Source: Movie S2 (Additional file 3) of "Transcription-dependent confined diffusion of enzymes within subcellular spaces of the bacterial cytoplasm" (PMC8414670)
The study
The authors use single-particle tracking in live Bacillus subtilis to ask where four riboflavin-synthesis enzymes are in the cytoplasm and how they move. One of them, RibH, is known to form 60-subunit capsids that can enclose a trimer of a partner enzyme, RibE.

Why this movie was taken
It is the example for cells lacking RibE (ribE deletion), to be compared with RibH in cells that have it. RibH is fused to the yellow fluorescent protein mVenus and made from its own gene locus, as the cell's only RibH. Grey/white is mVenus fluorescence, excited at 514 nm; red lines are trajectories from automatic spot detection and tracking (u-track). Single panel, greatly enlarged, so camera pixels (100 nm in the methods) show as squares. About 100 frames, 13.76 ms apart (12 ms integration), about 1.4 s in total. Cells are 2 to 4 µm long; cell outlines, clock and scale bar are not drawn. Fluorophores bleach during imaging.

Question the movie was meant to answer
Where are RibH-mVenus spots in cells without RibE, how bright are they, and how do they move over time?

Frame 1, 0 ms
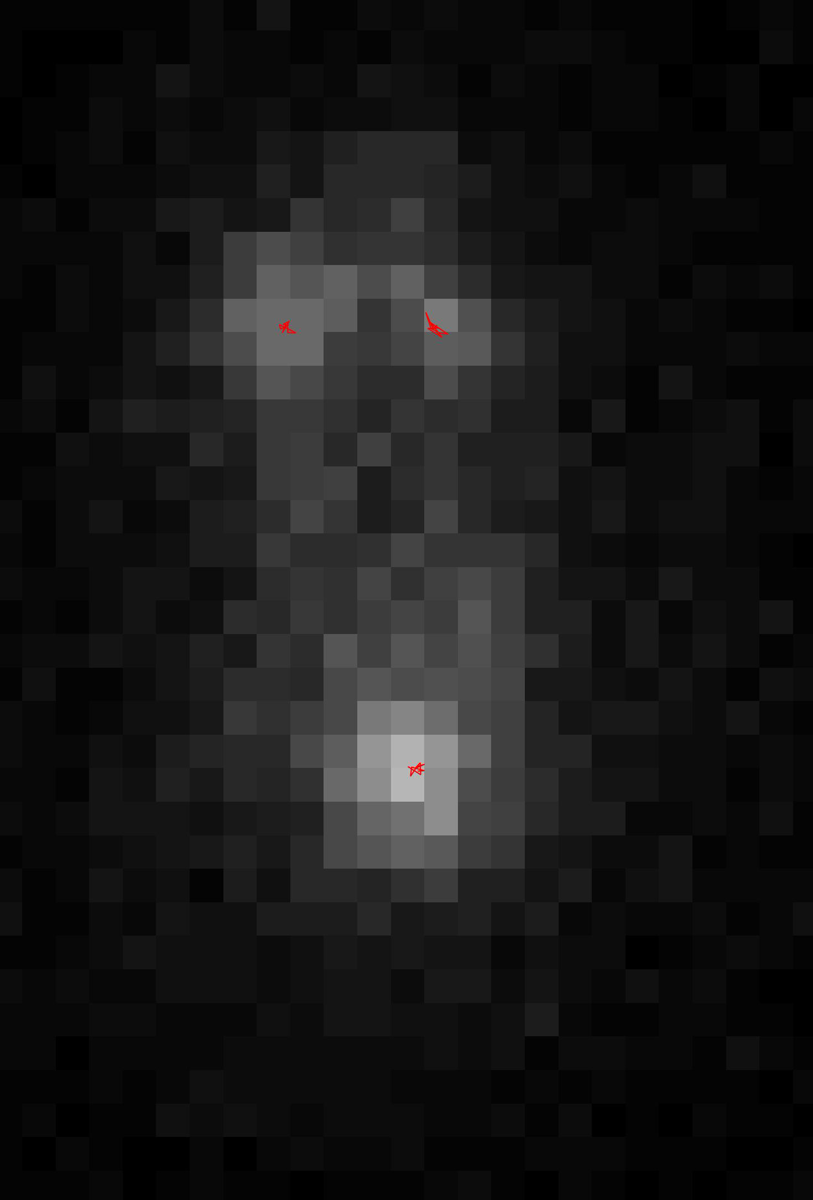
In this *Bacillus subtilis* cell, RibH (lumazine synthase) makes the penultimate intermediate of riboflavin synthesis, and RibE normally converts it to riboflavin. From other work, RibH pentamers build 60-subunit shells about 15 nm across, in equilibrium with free pentamers; a shell can hold a RibE trimer and so keep the two steps close together [PMC9048828]. Here RibE is absent and every RibH carries mVenus, so the movie asks whether RibH still gathers into bright particles, where they sit and how freely they move.

At the start, RibH is unevenly distributed. Dim fluorescence covers what is probably one rod, roughly 2.3 µm long, with three spots above it: two side by side near one end, about 0.45 µm apart, and a clearly brighter one near the other end. The bright spot is about 330 nm wide, against about 200 nm for the narrowest, near the diffraction limit. It therefore probably contains many RibH-mVenus copies spread over more than one 15 nm shell, as a cluster or a crowd of particles sharing a pocket, unless it is simply out of focus. The haze could be smaller, fast RibH oligomers smeared during the 12 ms exposure, plus out-of-focus particles and autofluorescence.

The spots' position toward the ends fits the known exclusion of RibH complexes from the nucleoid in cells that have RibE [PMC9827431], but DNA is unlabelled here. The tracks, already drawn, span about a pixel or less, suggesting confinement; one still frame cannot show motion.

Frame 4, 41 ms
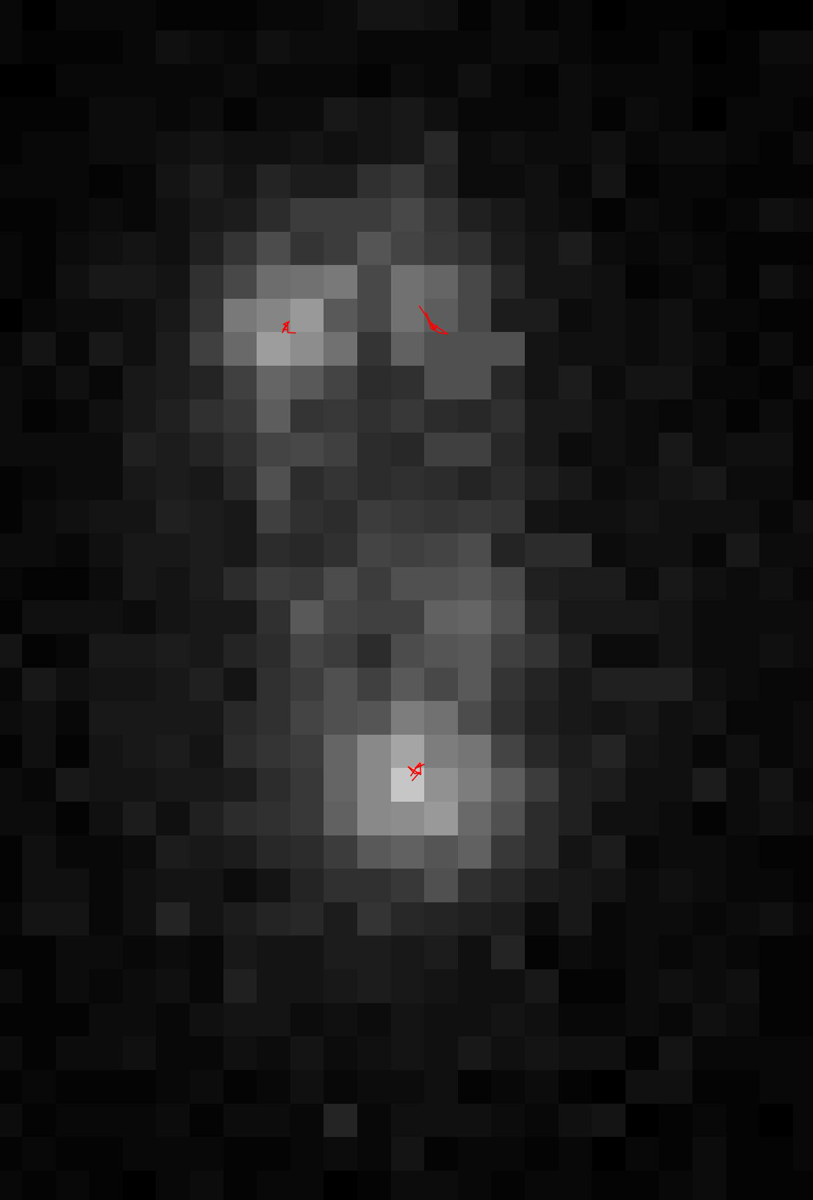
All three RibH-mVenus spots hold their places in this RibE-free cell over 41 ms: each stays within about a pixel (100 nm) of its start, and none crosses the dim cytoplasm between the ends. In cells with RibE, RibH classes assigned to pentamers and to capsids diffuse at about 1 and 0.4 µm²/s [PMC9048828], and would typically travel about 0.4 and 0.25 µm in this time. A single free pentamer or shell therefore does not fit. Either a larger assembly is held in place, or many RibH particles share a small pocket, so that their combined centre stays still while individuals move; 41 ms is too short to say.

The spot near one end remains the brightest. Of the paired spots, one looks brighter at 41 ms, while its neighbour dims, recovers and then looks more spread out. With so few photons per frame, noise or slight movement through the focal plane explains this more simply than RibH subunits joining or leaving.

A fourth, untracked patch of RibH stands above the haze at 14-41 ms, near mid-cell and about 0.5 µm from the brightest spot, with no counterpart across the cell. It could be a dim particle below the tracking threshold. The rest of the haze persists, probably as smaller or faster RibH that tracking misses.

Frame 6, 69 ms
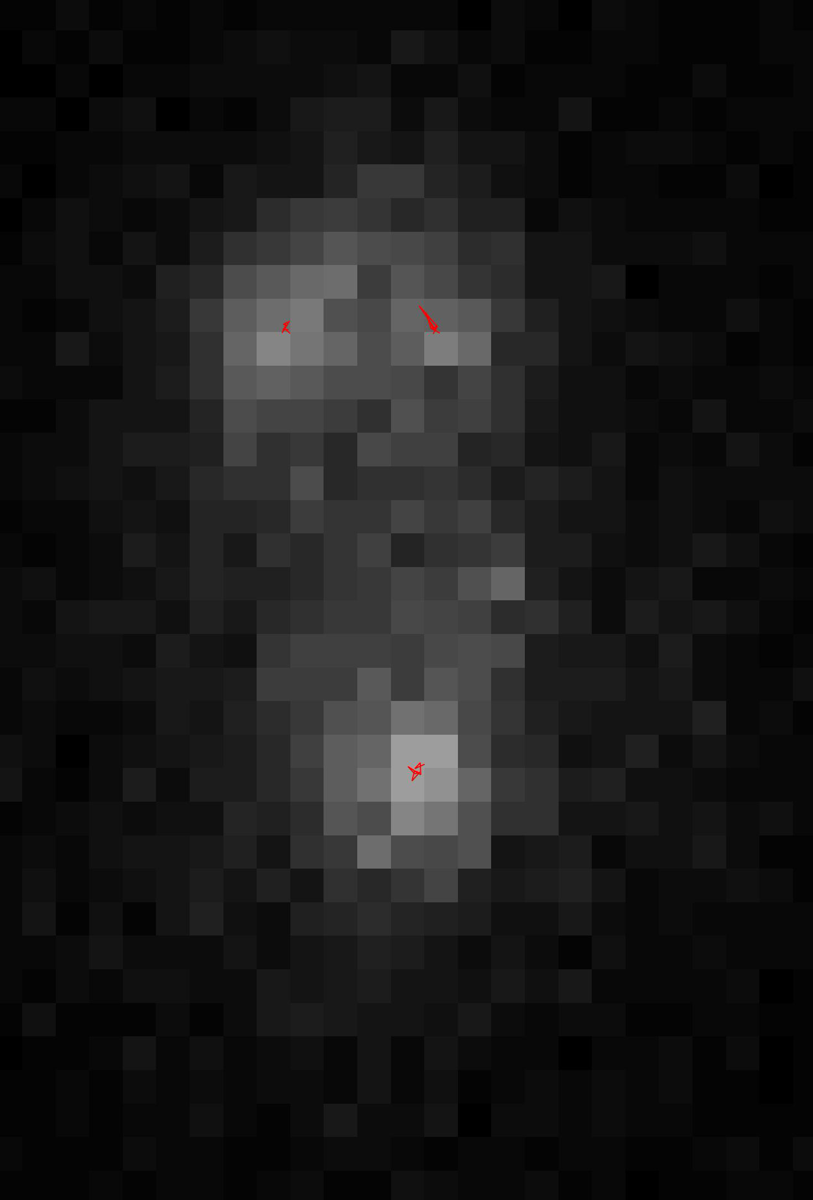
The three RibH spots persist and stay put in the RibE-free cell, so by 69 ms each is still within about a pixel (100 nm) of where it began. A free particle diffusing at 0.1 µm²/s would typically move about 170 nm in that time, so whatever the spots contain is slower than that, held in place or penned in, although three short tracks cannot prove it. A full shell carrying 60 mVenus would weigh roughly 2.5 MDa, about the size of a ribosome. Yet in cells with RibE the RibH class assigned to capsids still diffuses at about 0.37 µm²/s, and the slowest class at about 0.09 µm²/s [PMC9048828], so shell size and ordinary crowding alone would not fix a spot this firmly. Much of the jitter could be localisation error.

The brightest spot dims over these frames, and one of the paired spots is also weaker than at 41 ms. Slight defocus or photon noise fits, and partial bleaching of many mVenus copies could do this while leaving the RibH assembly intact. The mid-cell patch seen at 14-41 ms is still brighter than its surroundings, and the bright pixel at its edge is too narrow to be a separate RibH particle.

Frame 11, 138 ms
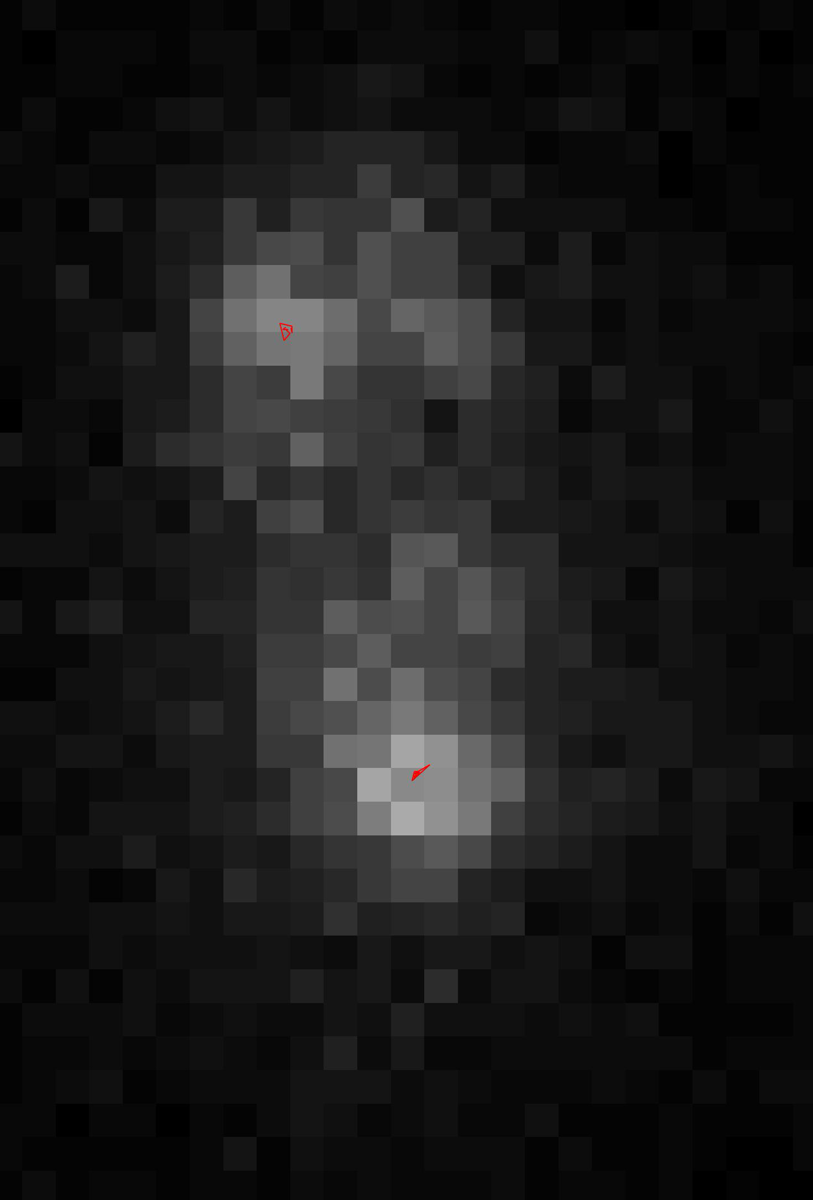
One RibH spot in the RibE-free cell drops out of tracking, while the other two remain in place. The weaker of the paired spots fades by 124 ms, and at 138 ms its trajectory is gone, leaving only a dim patch where it was. It has not visibly moved away. Probably it had too few emitting mVenus copies left for detection, or it drifted slightly out of focus. Breakup into smaller RibH oligomers would look similar, but nothing here points to it specifically.

Its neighbour and the brightest spot both stay within about a pixel (100 nm) over 138 ms. Free diffusion at 0.1 µm²/s would typically cover about 235 nm in that time, which strengthens the case for very slow or confined motion. The untracked mid-cell patch also stays at its site, fainter than at 41 ms.

The brightest spot is again nearly as bright as earlier, so most of the dimming at 69 ms was flicker rather than bleaching. Its persistence shows that many RibH copies stay concentrated at one place without RibE. Intensity alone cannot show whether they form closed shells, a larger aggregate, or a crowd of particles confined together.

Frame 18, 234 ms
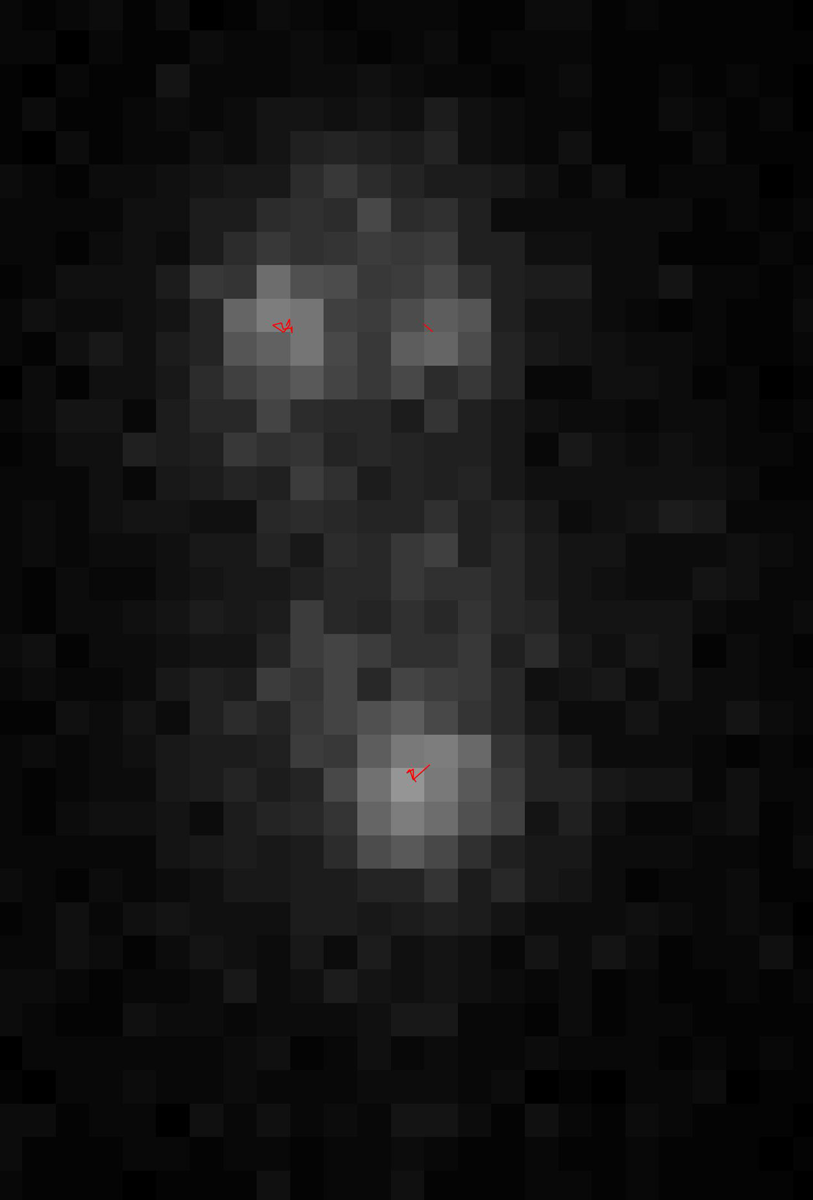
The weaker of the paired RibH spots becomes trackable again, so it probably never left or broke up. Fluorescence stays at its site throughout the gap and sharpens into a spot by 220 ms. At 234 ms it carries a new short trajectory, still about 0.43 µm from its neighbour, close to the original 0.45 µm. This weakens the breakup idea raised at 138 ms. Detection near the noise limit, or a small focal shift, is the simpler explanation, although another RibH particle arriving at the same site cannot be excluded.

The neighbour and the brightest spot still stay within about a pixel (100 nm), whereas free diffusion at 0.1 µm²/s would typically cover about 300 nm in 234 ms. The RibH spots therefore appear nearly immobile without RibE, either attached or built from many particles penned in a small space.

All three spots and the haze become dimmer at 234 ms, by about a fifth compared with 220 ms, and the faint glow around the cell weakens too. Less excitation explains so sudden and general a drop better than mVenus bleaching, and it does not indicate RibH loss.

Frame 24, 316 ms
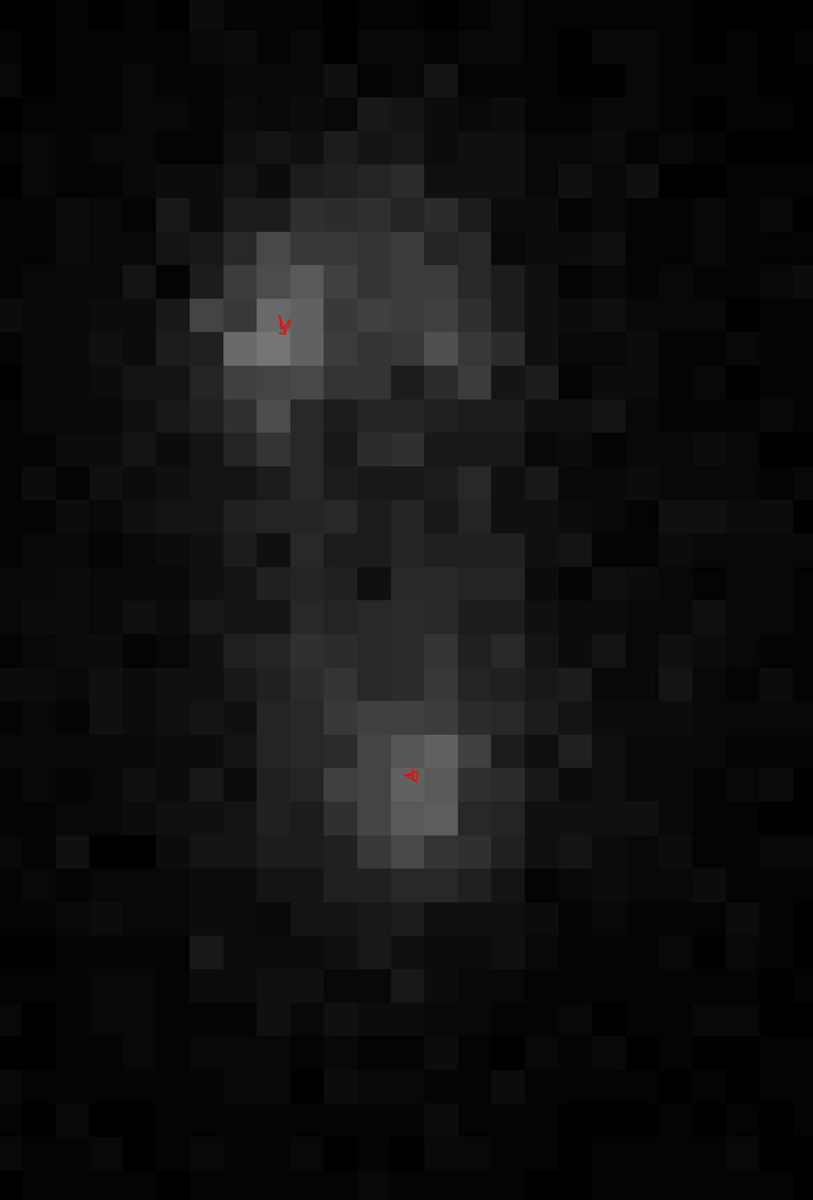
A shared dimming that began at 234 ms completes by about 248 ms and then lasts: the haze settles roughly 30% below its level of the first 220 ms, and the glow around the cell falls with it. Bleaching would be more gradual, so a step down in excitation is the likelier cause; RibH need not have left any assembly.

The RibH spots in the RibE-free cell remain almost stationary. At 316 ms the two still tracked are within about a pixel (100 nm) of their starting places, although free diffusion at 0.1 µm²/s would typically have covered about 350 nm. Their spread is not growing with time, which favours true confinement over merely slow free diffusion: either an attached assembly, or many RibH particles held in one pocket. The trajectories drop their older steps, so this rests on where the spots sit rather than on the length of the trails.

The weaker of the paired spots is followed through 303 ms, then loses its trajectory again at 316 ms, leaving a faint patch in place. This second dropout fits a dim particle near the detection limit and gives no sign of disassembly.

The brightest spot is strong at 303 ms, then falls below its neighbour at 316 ms; defocus, blinking or noise could explain one low frame. The mid-cell patch has sunk into the haze.

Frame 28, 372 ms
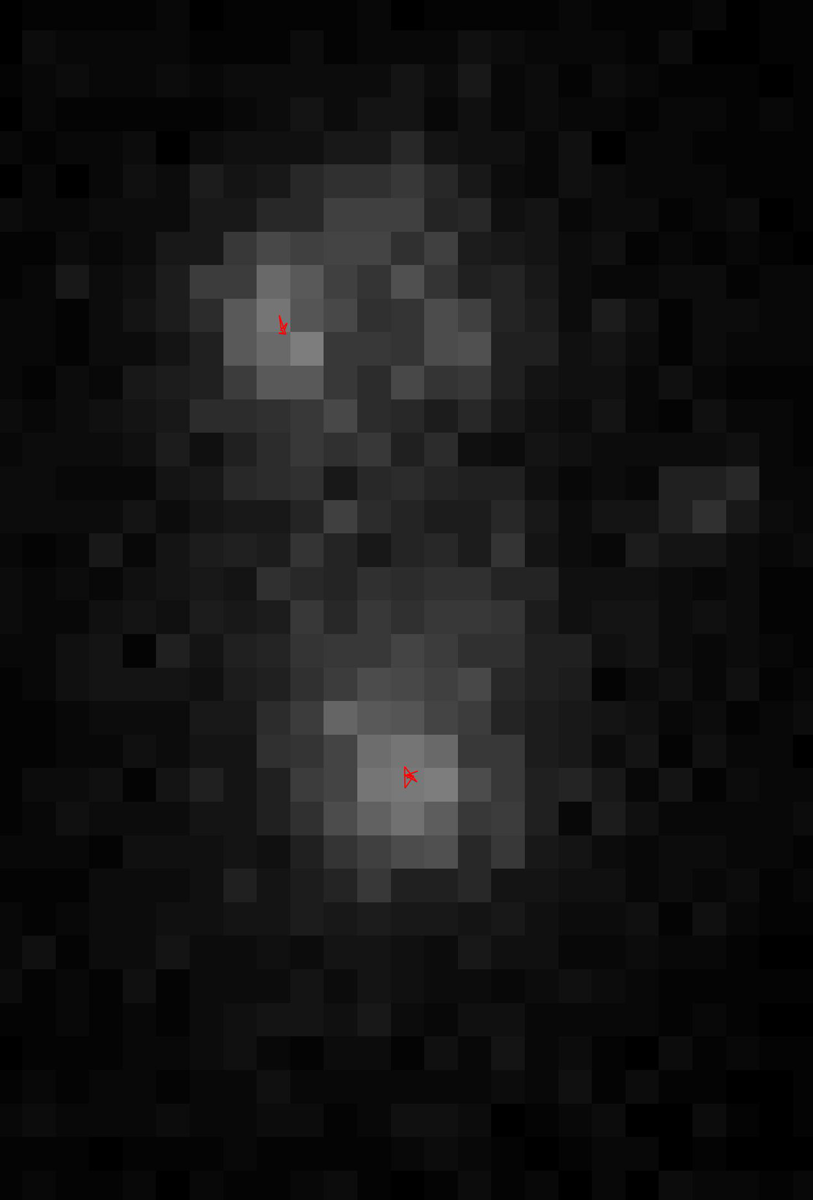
The brightest RibH spot recovers, so its low signal at 316 ms did not mark lasting loss of RibH or permanent mVenus bleaching. It dims again at 344 ms, then is clearly the brightest at 358 ms and still strong at 372 ms. Small movements through focus, mVenus blinking and photon noise could all cause such swings, and this movie cannot separate them. On average it no longer stands above its neighbour, whereas it began well above.

Both tracked spots still sit within about a pixel (100 nm) of their starting places, adding to the evidence for confinement without RibE. The weaker paired spot remains untracked, but its fluorescence stays in place, so detection is failing rather than the particle leaving.

Between the brightest spot and mid-cell, the haze strengthens at 358-372 ms, partly with a rise shared by the whole field, and a small bright patch appears at 358 ms. It lies at the site of the mid-cell patch of 14-138 ms, so a dim RibH particle that stays there and is only sometimes detected is possible, but one frame is too weak to distinguish it from noise.

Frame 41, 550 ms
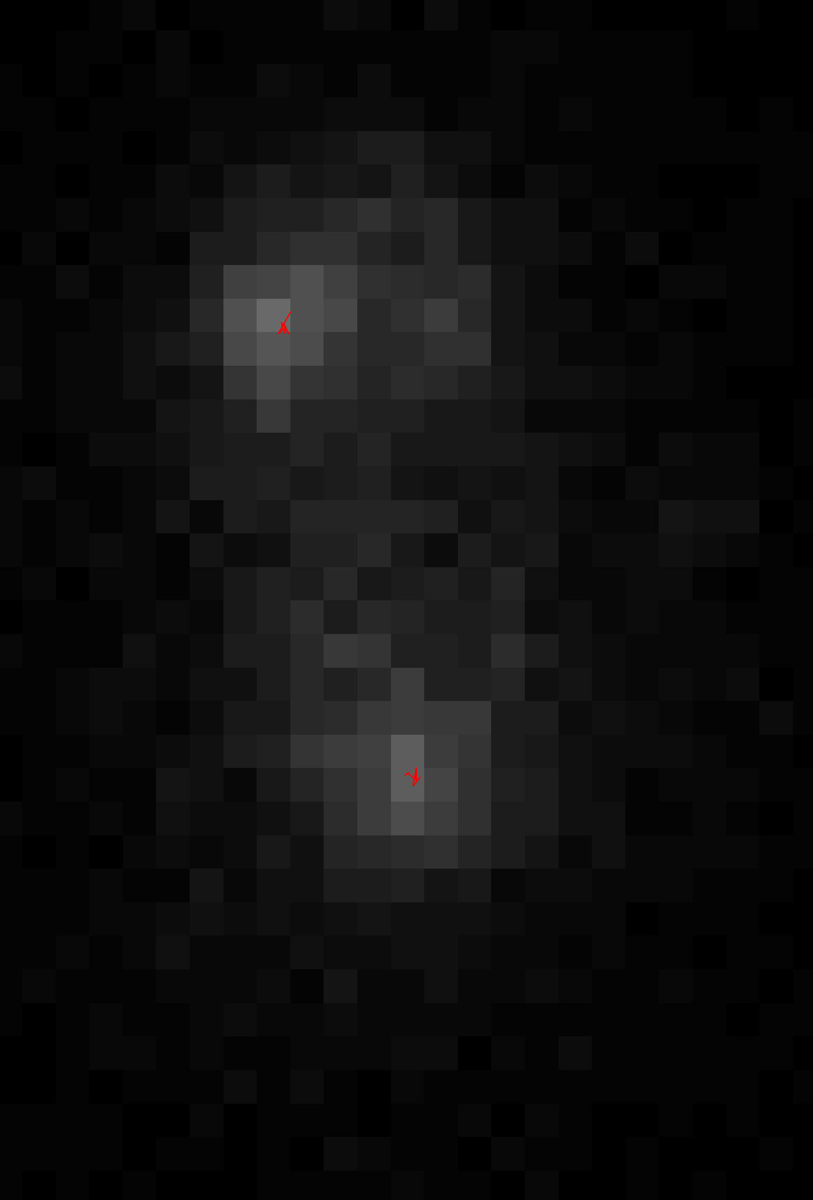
The two tracked RibH spots stay confined in the RibE-free cell: at 550 ms they are still about 1.4 µm apart, each within about a pixel (100 nm) of its start. Free diffusion at 0.1 µm²/s would typically have carried each about 470 nm, so attachment, or trapping of many particles in a pocket, probably holds them. Neither spot moves between the cell ends; exchange of dim RibH could go unseen.

The spot that began brightest no longer leads. It is similar to its tracked neighbour around 468-482 ms, then weaker from 495 to 550 ms. Because this order lasts over several frames, gradual bleaching of its mVenus copies is plausible, but a slow focal shift could also do it, and RibH loss is not required. Both spots and the haze are dim at 550 ms, and so is the glow around the cell, so that last drop probably reflects less excitation.

The weaker paired spot shows again at 468-509 ms without being tracked, which supports missed detection over disassembly.

